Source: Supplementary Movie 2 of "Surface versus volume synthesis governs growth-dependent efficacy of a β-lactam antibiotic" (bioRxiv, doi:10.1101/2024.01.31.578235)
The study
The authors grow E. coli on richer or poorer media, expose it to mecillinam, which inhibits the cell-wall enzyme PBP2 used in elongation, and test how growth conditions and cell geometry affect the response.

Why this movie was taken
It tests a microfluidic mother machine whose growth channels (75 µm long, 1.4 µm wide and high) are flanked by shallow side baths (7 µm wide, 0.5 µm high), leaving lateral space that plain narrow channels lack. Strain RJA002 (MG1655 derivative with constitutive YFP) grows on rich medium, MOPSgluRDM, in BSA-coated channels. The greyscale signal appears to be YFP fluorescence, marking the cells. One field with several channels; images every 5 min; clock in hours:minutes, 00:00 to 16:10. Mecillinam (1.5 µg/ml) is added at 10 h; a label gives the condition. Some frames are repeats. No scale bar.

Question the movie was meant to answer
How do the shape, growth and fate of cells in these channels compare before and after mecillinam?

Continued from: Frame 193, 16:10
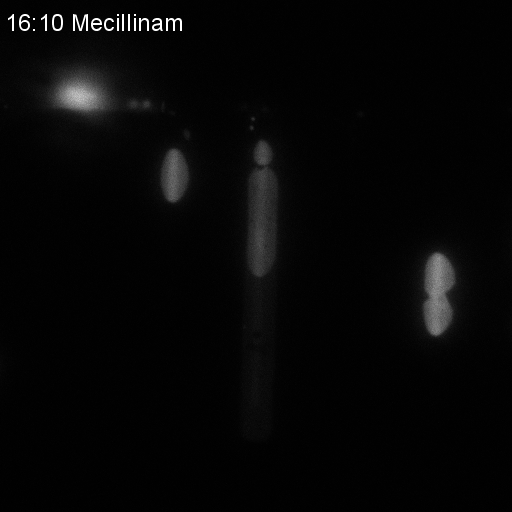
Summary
Constitutive YFP marks each E. coli cell's cytoplasm. Without drug, cells emerged from lag, reached fast growth by about 04:00, and stayed slim rods until 10:50, with mouth outflow balancing growth; one trench lineage doubled in about 40 minutes. Width control depends on side-wall synthesis by the elongasome, whose transpeptidase PBP2 mecillinam inhibits. The inherited wall probably delayed the effect: cells shortened by 11:30, were plainly wider by 11:50, and spread into lateral space by about 13:10. They kept making mass and attempting division, becoming giant ovoids, often notched.

Failure began with isolated cells while the rest were still swelling: one trapped cell vanished by 12:10, and from 12:20 single cells dimmed between intact neighbours and disappeared. Lysis took groups of cells at 13:15–13:20 and recurred afterward, while intact cells grew at roughly the pre-drug pace. Some damaged cells dimmed, kept their outlines and stopped growing, probably because their envelopes leaked. Other cells left with flow disturbances. By 16:10 few remained: one was still bright and two-lobed, while another had just released YFP into its channel. In the footage that follows, the two-lobed cell dims at 16:15 and is a ghost by 16:20, and by 16:30 no channel cell in this field retains bright YFP, nor does any reappear by 20:55.

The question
The movie answers clearly for shape, reasonably for continued growth, and incompletely for how each cell is lost. Before drug (10:00), cells are slim rods that grow, divide and exit at the mouths, without evident lysis. After drug, the same channels hold ovals, then ovoids many times larger (14:05, 15:15). They keep enlarging but divide poorly; some leak or lyse (12:20–13:05, 13:15–13:20, 14:10–14:20, 16:10–16:30). Loss of cells is therefore not proof of killing: expulsion explains many, as at 14:50. In the companion narrow-channel movie, treated cells widen only by about a quarter and stay rod-shaped, so lateral space clearly permits the swelling, but those channels also empty. With no parallel untreated control here, the lateral space's effect on survival and the lysed fraction remain unresolved.

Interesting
1. Late ovoids mostly lengthen, with width levelling near 7 to 8 µm. The baths' outer walls may impose width while wall is inserted without PBP2; other work attributes such expansion mainly to class A PBPs outside the elongasome [PMC5549755]. Moderately sure. Vary bath width and map new peptidoglycan with fluorescent D-amino acids; persistent rod growth after release would instead suggest recovered elongasome control.

2. Some cells lose part of their YFP, keep their outline and stop growing, one ovoid for over an hour (from 15:10) before it finally fades. Small leaks may collapse turgor or membrane potential without bursting the wall. Confident of the association, unsure of the cause; arrest might come first. Combine propidium iodide, a membrane-potential dye and a periplasmic reporter, then wash out drug to test recovery.

3. Large cells notch on one side, yet the right-hand end cell becomes indented on both and deepens its waist by 16:10. Partial FtsZ arcs may extend slowly around broad cells. Constriction is clear; the mechanism is a guess. Image FtsZ fusions with labelled septal wall, and vary FtsZ levels.

